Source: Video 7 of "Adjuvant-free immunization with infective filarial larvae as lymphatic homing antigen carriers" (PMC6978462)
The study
The authors attach fluorescent dyes or a foreign protein, chicken ovalbumin (OVA), to live infective third-stage (L3) larvae of the parasitic nematode Litomosoides sigmodontis, and test the larvae as antigen carriers in mice.

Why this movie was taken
It follows up the streptavidin "sandwich" method of attaching OVA. Live larvae were biotinylated, stained with Alexa-488 streptavidin, then given biotinylated OVA and Alexa-647 streptavidin. The legend says the 647 channel is shown, so the green is probably a display colour and should report the OVA-streptavidin layer. The legend gives the time after labelling as both 1 day and 3 days. The setting is not stated, but is probably in vitro. Single panel, one colour; printed clock 0 to 9.589 s over 44 frames, about 0.22 s apart; printed scale bar 75 µm. Identification rests on the file caption and the look of the larvae; the frames carry no label naming the movie.

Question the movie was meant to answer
What is the condition of the larvae after OVA labelling, do they move, and how is the label distributed on each body?

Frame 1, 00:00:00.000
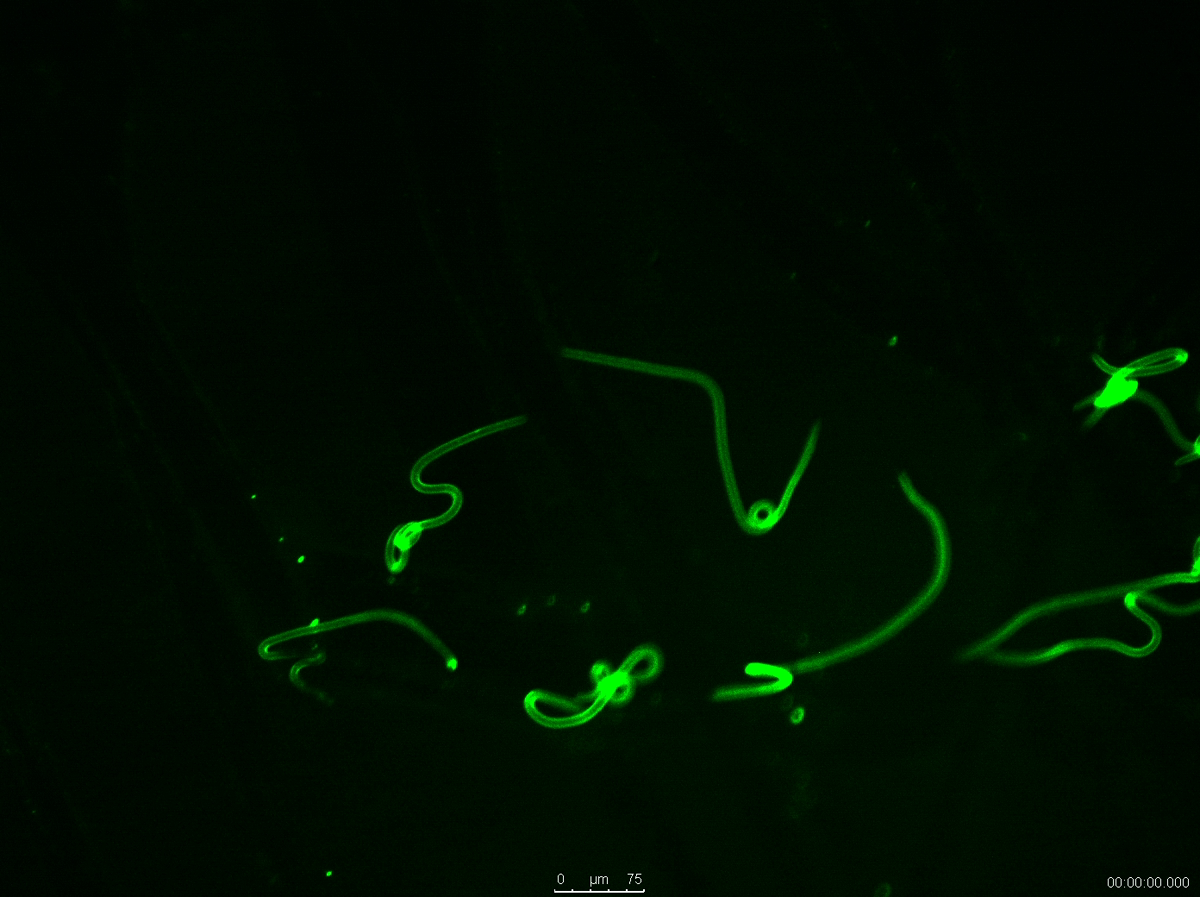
Several infective L3 larvae carry an OVA-streptavidin coat that outlines their bodies. Each larva is a muscular tube under internal pressure, wrapped in a collagen-rich cuticle with a thin surface coat. In nematodes generally, longitudinal muscles on opposite sides contract in turn against that pressure, and the elastic cuticle helps the body spring back. Biotin presumably attached to exposed surface proteins, and streptavidin then bridged it to biotinylated OVA. The test is whether larvae wearing this extra protein layer still move and keep it on.

The label looks mainly superficial: where larvae are in focus, two bright edges flank a dimmer core, as expected for a coated cylinder. The more evenly filled stretches are probably out of focus, so they do not show that OVA has entered the body. The coat seems uneven, with one strongly bright hooked segment and a bright tip on another larva, but loops and crossings also brighten simply by stacking labelled surfaces. Small bright particles nearby could be shed coat or labelled debris.

The bodies look continuous, without obvious rupture, and hold shapes from open curves to tight coils. Such bends fit active muscle, but a still posture cannot prove life; changes in bending over the next seconds can.

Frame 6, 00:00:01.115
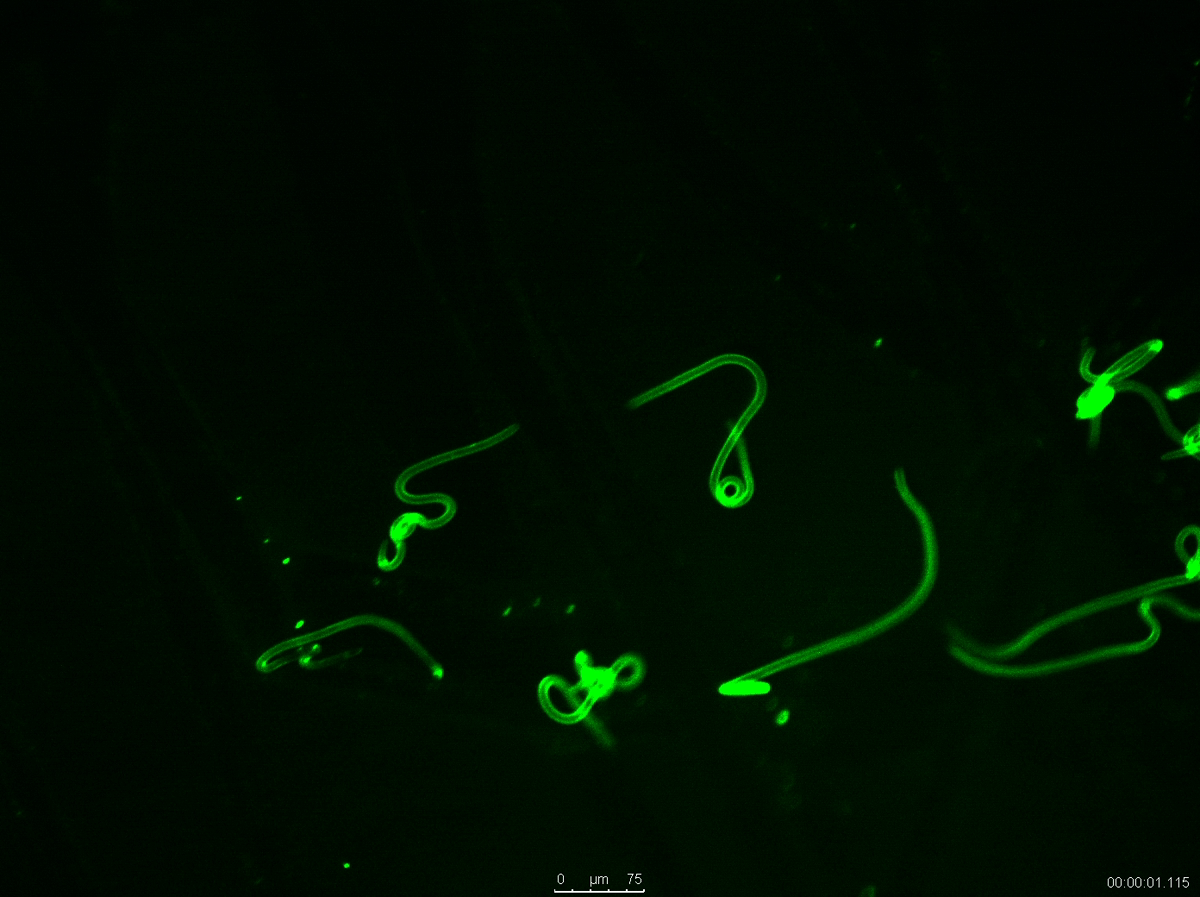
The larvae are alive and moving under their OVA coat: within 1.1 s several change posture in different ways, while the small shift shared by nearby particles is only drift. The central larva folds steadily from an open bend until its two arms cross, one end swinging roughly 80 µm, yet it keeps its tight small coil. Probably body-wall muscle shortens along the inside of the bend while the opposite side relaxes, with internal pressure keeping the tube from collapsing. The knotted larva tightens its large loop as a blurred length of body emerges beneath, and the hooked larva closes its fold. The S-shaped neighbour barely changes, so activity differs between animals.

The coat follows these bends without visible peeling, so it appears firmly attached on this timescale. Part of the central larva that looked filled now shows two bright edges, supporting the earlier view that defocus hid a surface label.

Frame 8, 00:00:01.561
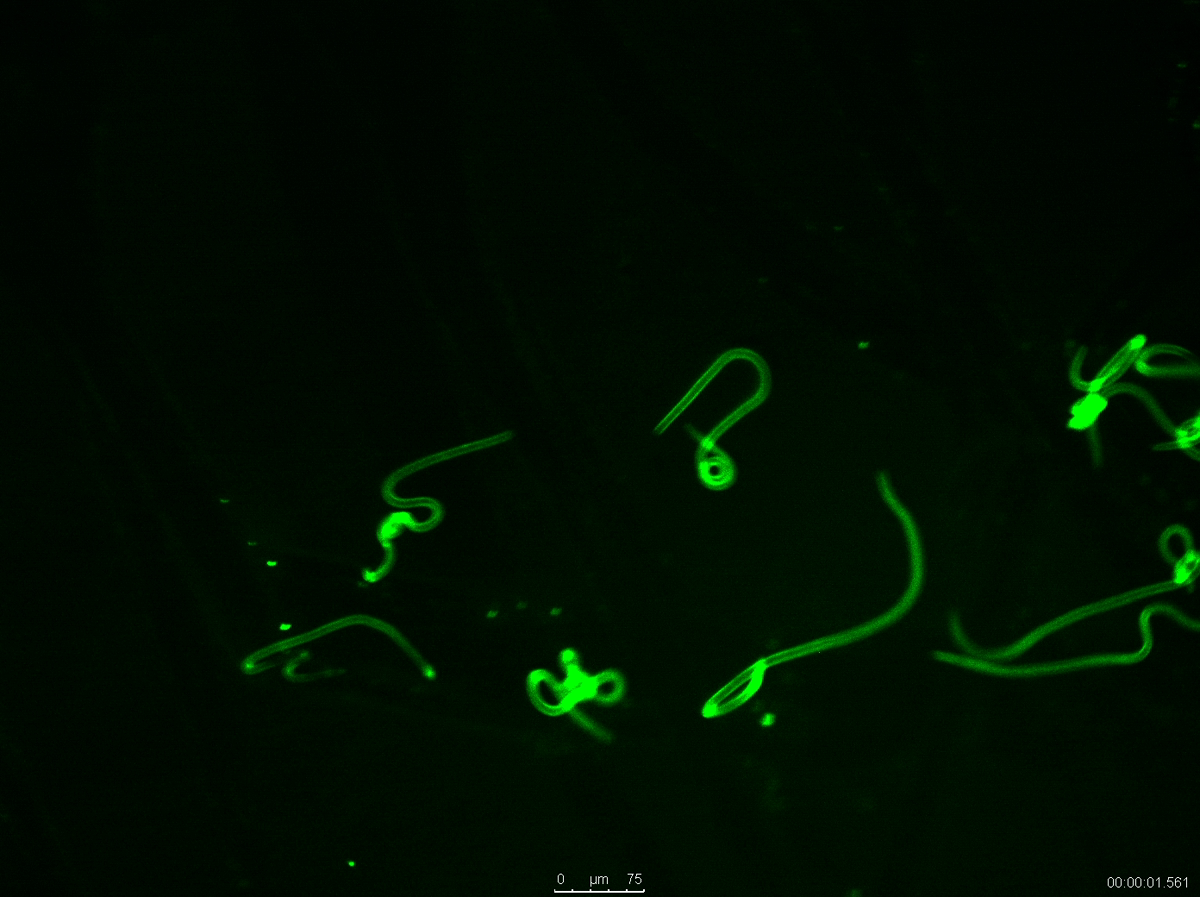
The larvae keep bending strongly, each on its own timing, which argues for active muscle rather than fluid carrying them along. The central larva draws its free arm inward by about 40 µm relative to nearby particles, narrowing its broad bend into a hairpin, and winds the loop around its coil tighter. Muscle shortening probably continues along the inner side of both bends. The larva that had closed its fold now spreads it into a long loop, its free end reaching back across the body, while the knotted larva becomes more compact. The S-shaped larva, nearly still before, uncurls its small end loop into a hook, so its earlier quiet was not paralysis.

The folded larva's solid bright bar opens into two labelled arms with a dark gap between them. Much of that brightness therefore came from overlapping coated surfaces, and probably a foreshortened arm tilting in depth, rather than extra OVA there. No coat visibly peels off.

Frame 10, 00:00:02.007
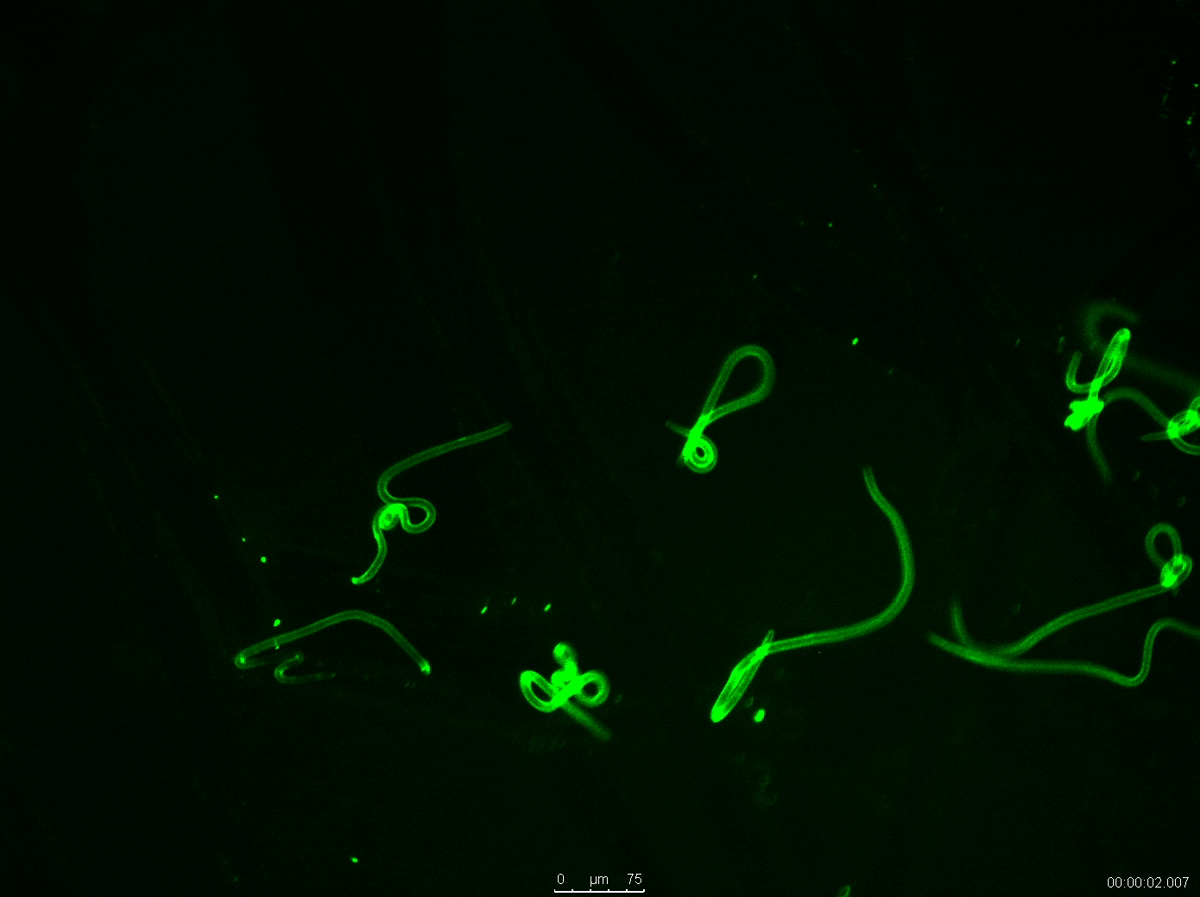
The larvae go on bending under their own muscle power, and each deforms a different part of its body while the particles show only a small shared drift. The central larva carries its free arm across the neck beside its coil, closing the hairpin into a teardrop while the coil itself stays wound. Local muscle contraction is probably tightening one bend while another holds. The larva with the long loop brings its two arms together as its free end pokes past the body. The S-shaped larva straightens its hooked end but closes its middle bend into a small loop, so neighbouring regions of one body change independently. Near the knotted larva, the animal with the simple fold barely moves.

As the S-shaped larva unfolds, its bright patch shrinks to a crossing, again pointing to stacked coated surfaces. A clump in the group at the edge stays intense while changing shape, so tight coiling or extra label both remain possible. No coat visibly peels away.

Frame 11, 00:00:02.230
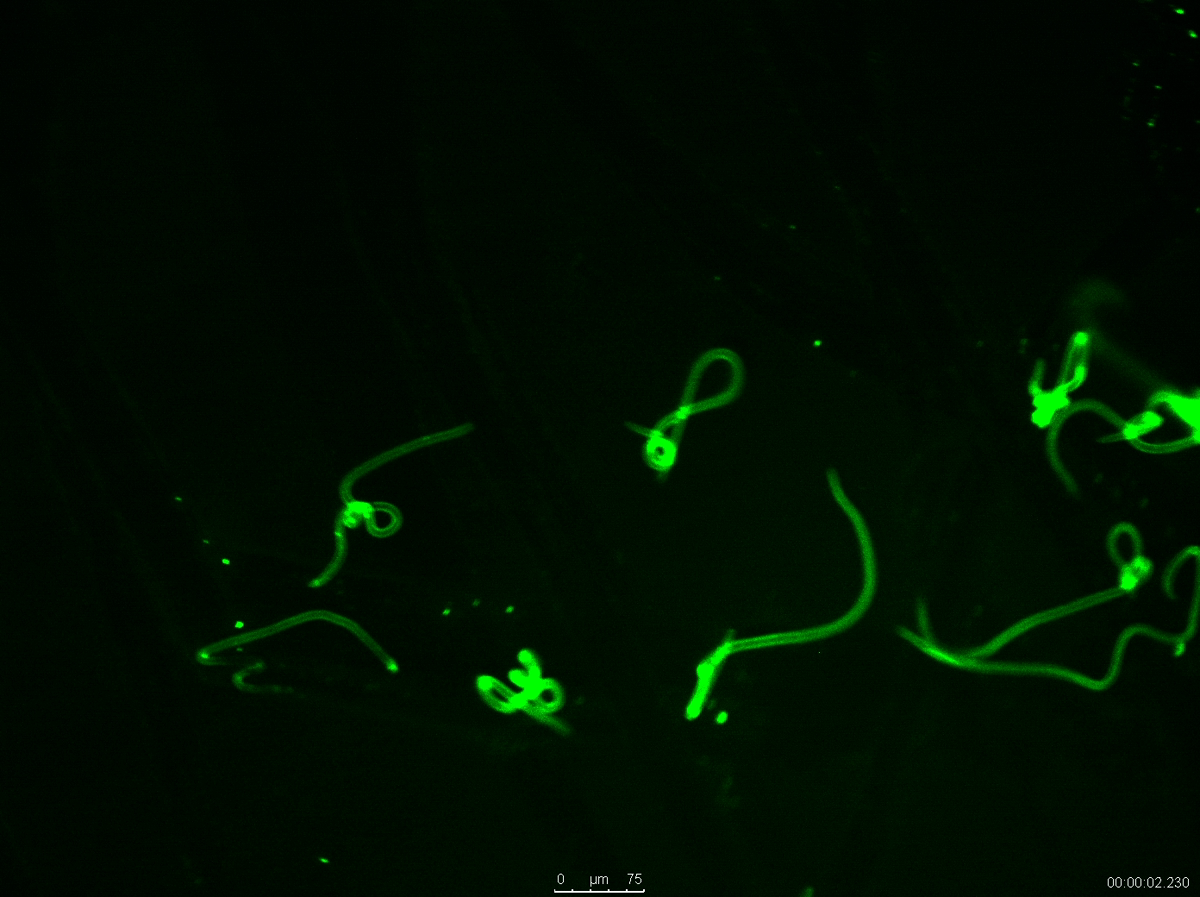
The larvae keep adjusting individual bends, but everything also shifts together by about 30 µm. Resting particles, larvae and the faint fixed bands behind them all move alike, while one freely drifting particle keeps its own slow pace through the jump. The field or the whole preparation has therefore moved; this is neither swimming nor fluid carrying the animals. With that subtracted, the central larva slides its arms further across each other: their crossing moves away from the coil, opening a gap and shortening the teardrop into a figure-eight. Its coil stays wound, so muscle is probably holding one bend while reshaping the next. The S-shaped larva pinches the neck of its middle loop shut, and the knotted larva narrows one loop. The simply folded animal again barely changes.

The long-loop larva swings its folded end roughly 15 µm and lays one arm over the other, becoming a solid bright bar again. Brightness that returns within 0.22 s as arms realign supports overlapping coats, not new OVA. Several bodies lose their paired edges together, probably from a focus change rather than label entering. No coat visibly peels.

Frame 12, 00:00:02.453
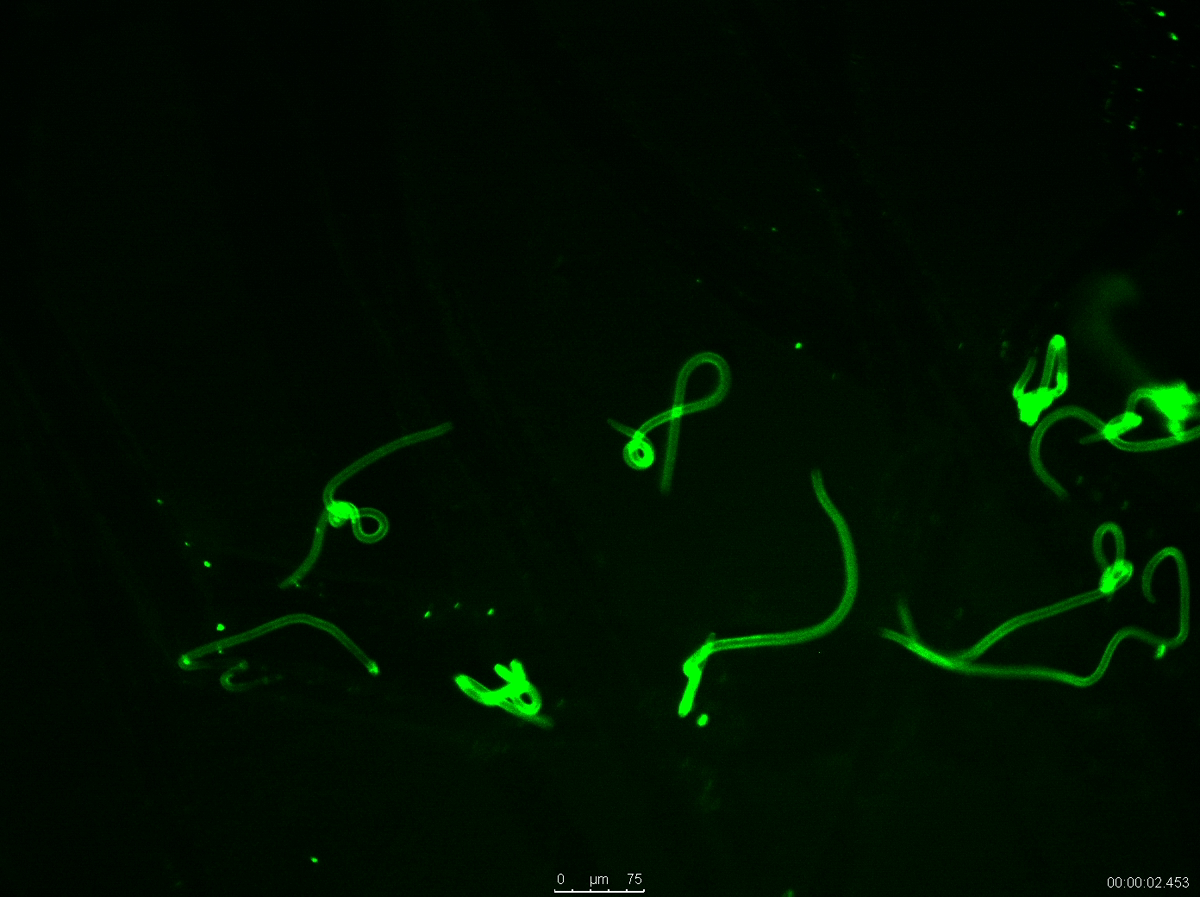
The larvae keep bending under their own power within another shared shift of about 16 µm, which particles and animals make together. With that removed, the central larva swings its free arm roughly 20 µm sideways, from across its coil to beside it, so the figure-eight opens. Its coil holds its curl, so muscle near that end is probably keeping its tension while muscle further along changes length. The knotted larva flattens its loops into a narrow V with short prongs, and the long-loop larva kinks more sharply at the base of its fold. The S-shaped larva mainly straightens its lower arm, while the simply folded animal again barely moves.

Once the free arm leaves it, the central coil shows a cleaner ring, so part of its brightness came from the arm's overlapping coat. Paired edges sharpen again on several bodies at once, which supports the earlier defocus explanation and a surface OVA layer. No coat visibly peels off.

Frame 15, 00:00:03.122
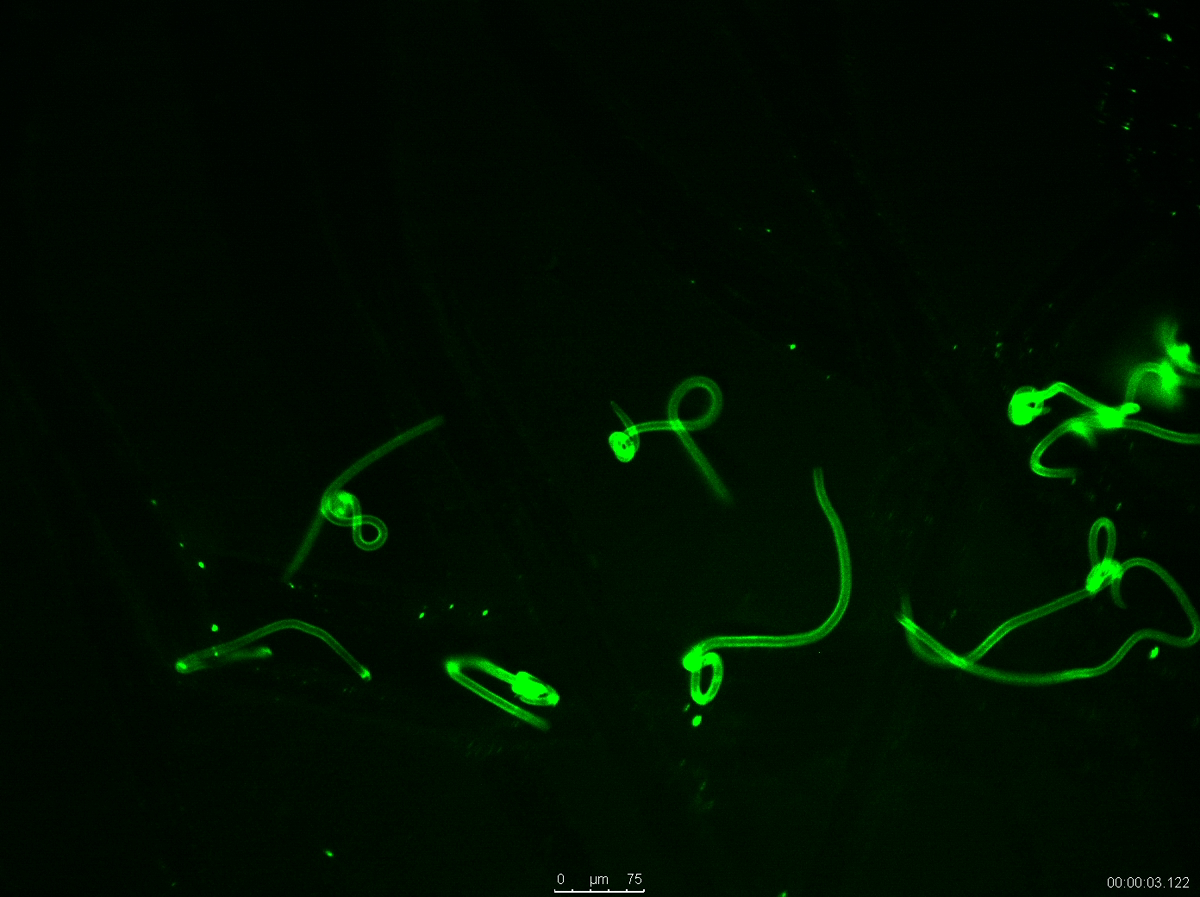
The larvae keep reshaping themselves by local muscle bending, with only about 5 µm of shared drift. The knotted larva unpacks its pronged loops into a long hairpin while keeping one end tightly coiled, so probably muscle in one region relaxes as another stays contracted. The central larva steadily sweeps its free arm outward by about 55 µm. In the edge group, a W-shaped fold abruptly collapses into a compact clump within 0.22 s, and a bent arm now links it to the neighbouring crossing.

The simply folded animal also becomes active: a faint hook beneath it straightens alongside the body, apparently its own end. This end lies at the fold, opposite the bright tip, so its folding does not explain why that tip is bright.

The long-loop larva's solid bar opens into a ring with a dark centre, again favouring stacked coats over extra OVA. One bright spot stays behind as a nearby larva lifts its bend away, so it was resting debris or already-shed label. The coats themselves stay continuous.

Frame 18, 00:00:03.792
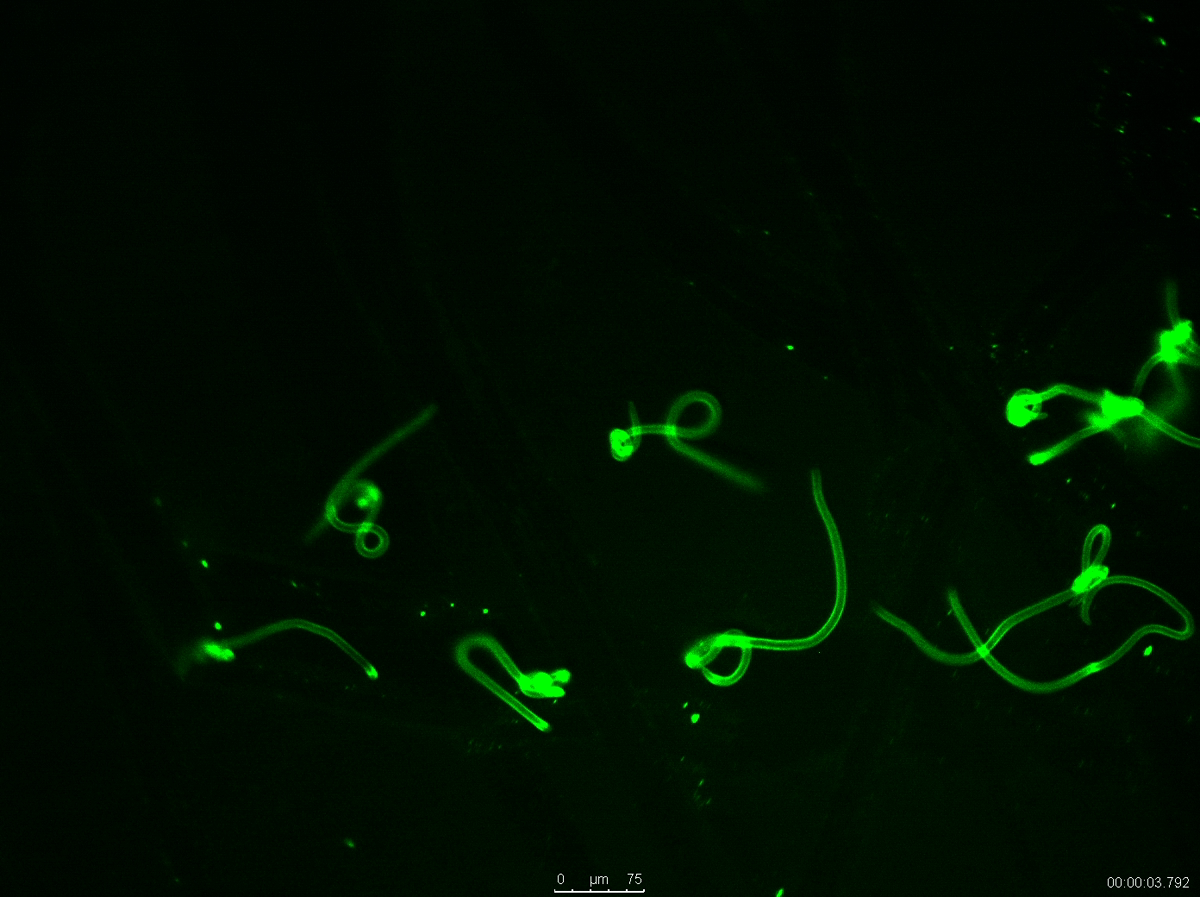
The larvae stay vigorous, and body ends now lead the movement. In the entangled pair near the edge group, two ends that lay together scissor apart by about 60 µm, while the knot behind them barely shifts. Particles nearby move only a few micrometres, so muscle in the end regions is probably doing this.

The central larva sweeps its free arm another 30 µm outward with its coil still wound, and the knotted larva relaxes its sharp hairpin into a rounded turn. The simply folded larva pulls its straightened end into a blurred, compact clump within 0.22 s, confirming that this end is mobile.

As the paired ends separate, their shared bright stripe shrinks to a spot at the crossing and each arm shows two edges, as stacked surface coats would. A short bright segment farther along one arm has no visible crossing; a kink, tilt or locally denser OVA could explain it. No coat visibly peels.

